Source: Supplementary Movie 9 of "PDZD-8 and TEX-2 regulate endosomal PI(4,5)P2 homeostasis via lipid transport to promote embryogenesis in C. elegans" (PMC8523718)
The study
The authors use early C. elegans embryos to ask how cells control where the lipid PI(4,5)P2, normally enriched in the plasma membrane, is found. They remove SMP-domain lipid transfer proteins and PI(4,5)P2 phosphatases and film the embryos live.

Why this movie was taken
It is a close-up used to compare PI(4,5)P2-positive vesicles with an early endosome marker; sister movies use other endosome markers. The embryo is an unc-26 (synaptojanin) mutant also lacking all four SMP proteins (pdzd-8, tex-2, tmem-24, esyt-2) and treated with ocrl-1 RNAi. Red is mCherry::PH-PLCδ1, a PI(4,5)P2 sensor; green is GFP::RAB-5, marking early endosomes. The three panels appear to be the same field in green, red and merged. Spinning disc confocal, one image every 5 s, 12 frames, with a printed clock running from 0 to 55 (seconds). Each field is 4.18 x 4.51 µm; the caption calls the structures representative PI(4,5)P2-positive vesicles. The exact embryonic phase is not stated.

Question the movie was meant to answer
How is the RAB-5 signal related to PI(4,5)P2-positive vesicles in space and over time?

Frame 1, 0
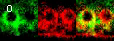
Just beneath the surface of this embryonic cell, internal membrane has kept a lipid identity that belongs to the plasma membrane. PI(4,5)P2 normally marks the plasma membrane, and in other cells it is a co-receptor for clathrin adaptors; shedding the coat after endocytosis requires its dephosphorylation, and OCRL takes part in this [PMC4358339]. RAB-5 and its effectors then build an early endosome richer in PI3P. This embryo lacks synaptojanin (UNC-26) and all four SMP proteins and is depleted of OCRL-1, so both lipid turnover and lipid transfer are impaired. The movie asks whether PI(4,5)P2-positive vesicles acquire or lose RAB-5.

At clock 0 the PH sensor lines what is probably the plasma membrane and decorates two rounded vesicles centred about 2 µm from it. Each has a RAB-5-free lumen roughly 1 µm across, as expected for a cytosolic protein binding the outer leaflet; PH haze within the neighbour's lumen probably comes from rim above or below the plane. They are far larger than single clathrin-coated vesicles, so they grew by fusion or were taken up whole; this frame cannot say which. RAB-5 overlaps the sensor around much of one vesicle and is concentrated beside it, whereas its neighbour has a strong PI(4,5)P2 rim but little RAB-5. They may be at different maturation stages, in either order. Between the first vesicle and the surface lies a mass of smaller PI(4,5)P2-positive membrane.

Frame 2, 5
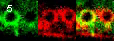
Both vesicles keep their separate identities over these 5 s, so the difference in RAB-5 is more than a momentary fluctuation. The RAB-5-positive vesicle now carries an almost closed RAB-5 coat, peaking at the same distance from the lumen as the PI(4,5)P2 sensor, within about 0.1 µm. RAB-5 therefore appears to occupy a membrane that still holds PI(4,5)P2; which came first is not seen. The neighbour keeps its PI(4,5)P2 rim with little RAB-5, apart from a patch on its surface-facing side. PI(4,5)P2-positive membrane has increased between the two vesicles on their interior side, without matching RAB-5.

The RAB-5 mass beside the first vesicle has spread along its base, and a narrow RAB-5 extension now stands out, reaching the PI(4,5)P2-rich surface membrane. Some signal was already there at clock 0, so this is a rearrangement. It could be a tubule or small early endosomes lined up, but no fusion is visible. The fuller coat may reflect RAB-5 recruitment, local redistribution or a slight focus shift; one interval cannot separate these.

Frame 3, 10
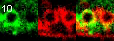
The early-endosome membrane around the first vesicle is reorganising within seconds, while the vesicle itself stays intact. The RAB-5 extension that reached toward the surface is no longer continuous: a compact RAB-5 spot remains beside the PI(4,5)P2-rich surface membrane, separated by a dimmer gap from the RAB-5 mass at the vesicle's base. A tubule may have broken, but small separate endosomes shifting apart or out of focus would look the same, so the tubule reading is weakened, not excluded. RAB-5 has also become denser on the vesicle's outer flank, probably from endosomes clustering against it; no fusion is visible.

RAB-5 and the PH sensor still share this vesicle's rim. The sensor looks somewhat weaker on its flanks but not at its base, which is within frame-to-frame variation. The neighbour remains PI(4,5)P2-rich and RAB-5-poor. PI(4,5)P2-positive membrane now bridges the two vesicles on their interior side with little RAB-5, probably small vesicles packed between them, since a true connection cannot be resolved. A faint PI(4,5)P2 ring with little RAB-5 also shows deeper in the cytoplasm, probably another vesicle entering the focal plane.

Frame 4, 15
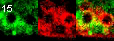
RAB-5 membrane is still being rearranged around the first vesicle, and its coat has become lopsided. RAB-5 has fallen by roughly 40% along the side facing the cell interior but stays dense on the outer flank and at the base, where it now extends toward the neighbour. The PH sensor does the reverse: it persists on the interior-facing side and weakens on the outer flank and at the base. The two markers can therefore vary independently around one vesicle, and RAB-5 can fall locally while PI(4,5)P2 remains. This may be RAB-5 redistribution or endosomes moving along the vesicle, though PI(4,5)P2-positive membrane adjoining the interior side may add to the PH signal there.

The compact RAB-5 spot beside the surface membrane has kept its place and become rounder, which favours a separate small endosome over a tubule remnant. The neighbour has moved about 0.2 µm closer to the surface, keeping a strong PI(4,5)P2 rim with little RAB-5. Between it and the surface, a more distinct RAB-5 patch overlaps the PH sensor, probably a small endosome carrying both; it has not spread around the vesicle.

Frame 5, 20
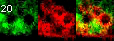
Early-endosome membrane is now pooling between the two vesicles rather than enclosing either one. RAB-5 forms a broad mass from the cleft between them down toward the surface membrane, with a second dense patch remaining on the first vesicle's outer flank. The centre of the mass near the surface is poor in PH sensor, so much of it is probably conventional endosomes with little PI(4,5)P2. The compact RAB-5 spot is now only a slight bump at the edge of this pool; it may be joining the cluster.

The first vesicle has lost much of its clear rim, with both probes weaker on its interior-facing side, RAB-5 more than PH. That could be the vesicle drifting in depth, but it is not a handover from lipid to RAB-5.

The neighbour has moved slightly toward the first vesicle. Its PI(4,5)P2 rim is unchanged in strength and still strongest toward the first vesicle and at its base, as it has been from the start. RAB-5 is a little stronger along its cytoplasm-facing rim but barely above the surrounding signal, so this is not yet a coat, and the RAB-5 patch beneath it has faded. A smaller PI(4,5)P2-ringed, RAB-5-poor profile is clearer deeper in the cytoplasm. Near the surface beside the first vesicle, the PI(4,5)P2-positive mass shows a honeycomb texture, probably several small vesicles packed together.

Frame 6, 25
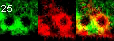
The neighbour is still PI(4,5)P2-rich even as early-endosome membrane comes up against it. Its PH rim, until now stronger on two sides, is thick and nearly even all round; more lipid, adjoining PI(4,5)P2-positive membrane or a shift in focal depth could each do this. The RAB-5 pool now runs as a band from the first vesicle's outer flank, under its base and through the cleft to the neighbour's base, where it overlaps the PH sensor. RAB-5 is strongest on the side of the neighbour touching the pool, which suggests endosomes pressed against it more than a coat around its membrane, though resolution is limiting.

The first vesicle's lumen is clear again, with RAB-5 and PH overlapping at its base and outer flank but PH reduced on its interior-facing side. RAB-5 had dropped there first, so the order on this side is not RAB-5 replacing PI(4,5)P2. Both vesicles moved together by about 0.3 µm, partly toward the surface, and their centres are now about 1.85 µm apart against 2.1 µm at clock 15, so they are slowly drawing closer. The pool's core near the surface remains PH-poor, and the small deeper profile is no longer distinct.

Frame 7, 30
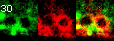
The early-endosome band beneath the two vesicles is breaking into separate domains, so much of that RAB-5 probably sat on clustered, mobile endosomes rather than on a stable coat. RAB-5 has thinned under the first vesicle's base and along its outer flank, leaving one patch on the upper flank, another at the lower flank, and a mass centred below the cleft. The cleft itself has dimmed. A compact RAB-5 lobe now projects from the central mass to the surface membrane, where it overlaps the PH sensor. It could be an endosome touching PI(4,5)P2-rich membrane or one carrying the lipid itself; overlap at this resolution cannot decide.

The first vesicle's lumen persists but is stretched to about 1.3 by 0.9 µm, and both probes are now weak around it; PH on its interior-facing side has not recovered. A vesicle being deformed, losing membrane or sliding out of the plane would all look like this. The neighbour keeps a thick, closed PI(4,5)P2 rim and has moved a further 0.2 µm toward the surface. The RAB-5 band at its base is narrower, so the contact seen at clock 25 has not become a coat.

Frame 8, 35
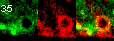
The first vesicle has dropped out of view as a vesicle within 5 s. Its lumen no longer excludes RAB-5: diffuse RAB-5 signal at about cytoplasmic level fills the site, and the remaining PH sensor on its interior-facing side is gone. Lipid loss alone would leave a dark lumen, so this vesicle probably moved out of the focal plane, or shrank or collapsed. The mass of small PI(4,5)P2-positive membrane between it and the surface also weakened by about a third, as if this part of the cytoplasm moved together. Because the neighbour remains sharp, a focus shift of the whole field is less likely. This is not evidence that PI(4,5)P2 was cleared as RAB-5 arrived.

The early-endosome membrane partly outlasts it. RAB-5 persists at the former lower flank and in the lobe at the surface membrane, while the upper-flank patch has gone, consistent with some of this RAB-5 belonging to separate endosomes.

The neighbour keeps its PI(4,5)P2 rim, and weak RAB-5 can now be followed around most of that rim, largely because the signal around it has dimmed. This could be early recruitment or nearby endosomes, and needs to persist to count as a coat.

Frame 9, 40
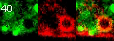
The neighbour persists as a discrete PI(4,5)P2-rich vesicle, while the first vesicle stays absent for a second frame. A narrow PH-poor gap now separates much of the neighbour's base from the surface membrane, where the two signals had merged at clock 35. Its centre lies only about 1.3 µm from that membrane, against 2.0 µm at clock 10, so it has settled toward the surface and is not travelling inward. The gap supports a separate compartment, although a connection outside this plane remains possible. Weak RAB-5 still overlaps its rim, but is little brighter than the surrounding cytoplasm. It could be slight recruitment or the soluble RAB-5 pool blurred into the rim, and PI(4,5)P2 shows no matching decline.

The first vesicle's former site holds diffuse RAB-5 and almost no PH signal. Beside it the two compact RAB-5 bodies, at the former lower flank and at the surface membrane, persist; both overlap moderate PH signal, so they may carry PI(4,5)P2 or simply lie against membrane that does. By contrast, a bright RAB-5 body coming into view deeper in the cytoplasm has almost no PH signal, as expected of a conventional early endosome. RAB-5 and PI(4,5)P2 can therefore coincide, but neither reliably predicts the other.

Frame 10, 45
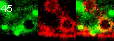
The neighbour gains RAB-5 while its PI(4,5)P2 rim thins, but not far enough to call a change of identity. Its PH rim has become thinner and patchier within 5 s, about 15% weaker, while the surface membrane stays bright, so bleaching is an unlikely cause. The rim had been stronger than usual from clock 25 to 40 and is now close to its strength at clock 0, so the drop lies within the variation already seen and may be a small change in depth or the departure of adjoining membrane.

RAB-5 has meanwhile spread from the lobe at the surface membrane up the flank facing the first vesicle's former site and under the base, overlapping the remaining PH signal. Spread from one side suggests endosomes pressing against or joining the vesicle, though direct RAB-5 recruitment is possible; no fusion is visible. The vesicle now sits about 1.2 µm from the surface, and the endosomes fill the narrow space beside it.

Deeper in the cytoplasm, a PI(4,5)P2-positive, RAB-5-poor profile has become clear, probably by entering focus. A dense RAB-5 body lies against it without coating it, so proximity alone does not produce a RAB-5 coat.

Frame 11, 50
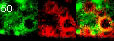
The neighbour now shows RAB-5 and PI(4,5)P2 together around most of its membrane. RAB-5 traces a thin, nearly closed ring around the lumen, and on the cytoplasm-facing side, away from the endosome mass, it stands two to three times above the cytoplasm just outside. Blur from adjacent endosomes or from soluble RAB-5 does not easily explain a ring there, so modest recruitment is the better reading, although part of the contrast comes from the surroundings having dimmed. The ring is still much weaker than the coat the first vesicle carried at clock 5 to 10.

RAB-5 is joining or remaining on membrane that keeps its PI(4,5)P2: the PH rim is thick and bright along the flank facing the first vesicle's former site and at the base, so the thinning at clock 45 was transient. Such fluctuations probably reflect small movements in depth, or PI(4,5)P2-positive membrane coming and going beside the vesicle.

The RAB-5 mass beside the vesicle has broken up into a compact body at the surface membrane and a patch on the vesicle's flank, as expected if it was mobile endosomes. Deeper in the cytoplasm, the PH-positive profile persists around a RAB-5-free centre, still RAB-5-poor despite RAB-5 bodies nearby.

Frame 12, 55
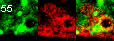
The neighbour ends the movie still PI(4,5)P2-positive while early-endosome membrane gathers beside it again. RAB-5 has expanded into a broad mass against its base and the flank facing the first vesicle's former site. The RAB-5 ring persists, overlapping the PH sensor around a clear lumen; on the cytoplasm-facing side it remains nearly twice the signal just outside. This second frame strengthens the case for modest recruitment, though the mass still adds signal on the near side. The PH rim is about as strong as at clock 0, while RAB-5 around it is about half as strong again.

PH signal has also spread from that flank into previously PH-poor cytoplasm, partly overlapping the RAB-5 mass. Small membranes carrying both probably moved in, or a larger vesicle's edge entered focus; no fusion or budding is visible. Near the surface, a small PH-ringed profile with little RAB-5 lies in the mass of PI(4,5)P2-positive membrane present since the start, and a new compact RAB-5 body lies between the neighbour and the fading deeper profile.

Across 55 s, RAB-5 can share membrane regions with PI(4,5)P2 without lasting lipid loss on the one vesicle followed throughout. Overlap is variable and partial, and no ordered handover is seen. Without a control here, the mutations cannot be assigned as the cause.

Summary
Normally, endocytic membrane loses PI(4,5)P2 and becomes a RAB-5-positive early endosome. In this embryo, impaired in lipid turnover and transfer, two PI(4,5)P2-ringed vesicles with lumens near 1 µm lay about 2 µm beneath the probable plasma membrane, beside a mass of smaller PI(4,5)P2-positive membrane. At clock 0–10, RAB-5 shared much of the first vesicle's rim, while its neighbour was PI(4,5)P2-rich and RAB-5-poor. RAB-5 membrane rearranged continually: the first vesicle's coat became lopsided (15), RAB-5 pooled between and beneath the vesicles (20–25), then split into patches (30). The vesicles drew closer, from about 2.1 to 1.7 µm, and the first disappeared between 30 and 35, its lumen replaced by diffuse RAB-5 signal, probably because it left focus, though shrinkage or collapse is possible. The neighbour lasted throughout and moved toward the surface, from 2.0 µm at clock 10 to about 1.2 µm at 45. RAB-5 strengthened on its rim from 20–25 and formed a thin, nearly closed ring by 50; its PH rim fluctuated but ended about as strong as it began. No fusion, scission or ordered conversion was visible.

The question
Partly answered. RAB-5 and PI(4,5)P2 can occupy the same vesicle region: clocks 0–10 show this best on the first vesicle, and 50–55 show a weaker ring on the neighbour. Overlap is uneven and changing, and some RAB-5 bodies have little PH signal (40), so the markers are not equivalent. In time, RAB-5 around the neighbour rose about half again without lasting PI(4,5)P2 loss, which argues against obligatory rapid exchange there. On the first vesicle's interior-facing side RAB-5 fell before PH did (10–25), the opposite of RAB-5 replacing the lipid, though neighbouring membrane and focus limit that reading. Neither vesicle's formation nor a complete maturation is seen. With two vesicles and one focal plane, the movie cannot establish a general order, and without a matched control it cannot show what the mutations changed. In sister movies, large PI(4,5)P2-ringed vesicles are abundant when both phosphatases and PDZD-8 and TEX-2 are missing, but sparse when only the phosphatases are removed.

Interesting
First, the vesicles are far larger than single clathrin-coated vesicles. They may arise by fusion of endocytic vesicles or by bulk uptake. The size is clear; its origin is unknown. In fly cells lacking the OCRL system, large PI(4,5)P2-rich vacuoles mostly lack endosome markers, and the authors think they are endosomes that lost their identity [PMC6408333]; here the first vesicle did carry RAB-5. Imaging from formation with a fluid-phase or surface-membrane tracer, plus electron microscopy, would test this and whether any remain connected to the surface.

Second, RAB-5 bodies repeatedly gather beside the vesicles, especially between them and the surface (20–30, 55), yet the neighbour gains only a thin ring. They may be tethered or delivering RAB-5 membrane, or just crowded as the vesicle moves toward the surface; confidence is low to moderate. Faster volumetric imaging, tests against randomised positions and depletion of RAB-5 tethering effectors would help.

Third, adjacent vesicles differ in RAB-5 despite both carrying PI(4,5)P2. The RAB-5-poor one could be younger, or could be past its RAB-5 stage: in sister movies of the same strain background, similar PI(4,5)P2 vesicles carry RAB-7 or RAB-11.1 around their rims. They may also differ in PI3P or RAB-5 activator content. The difference is clear early on; its cause is a guess. Following individual vesicles from birth with RAB-5, RAB-7 and PI3P reporters would test it.

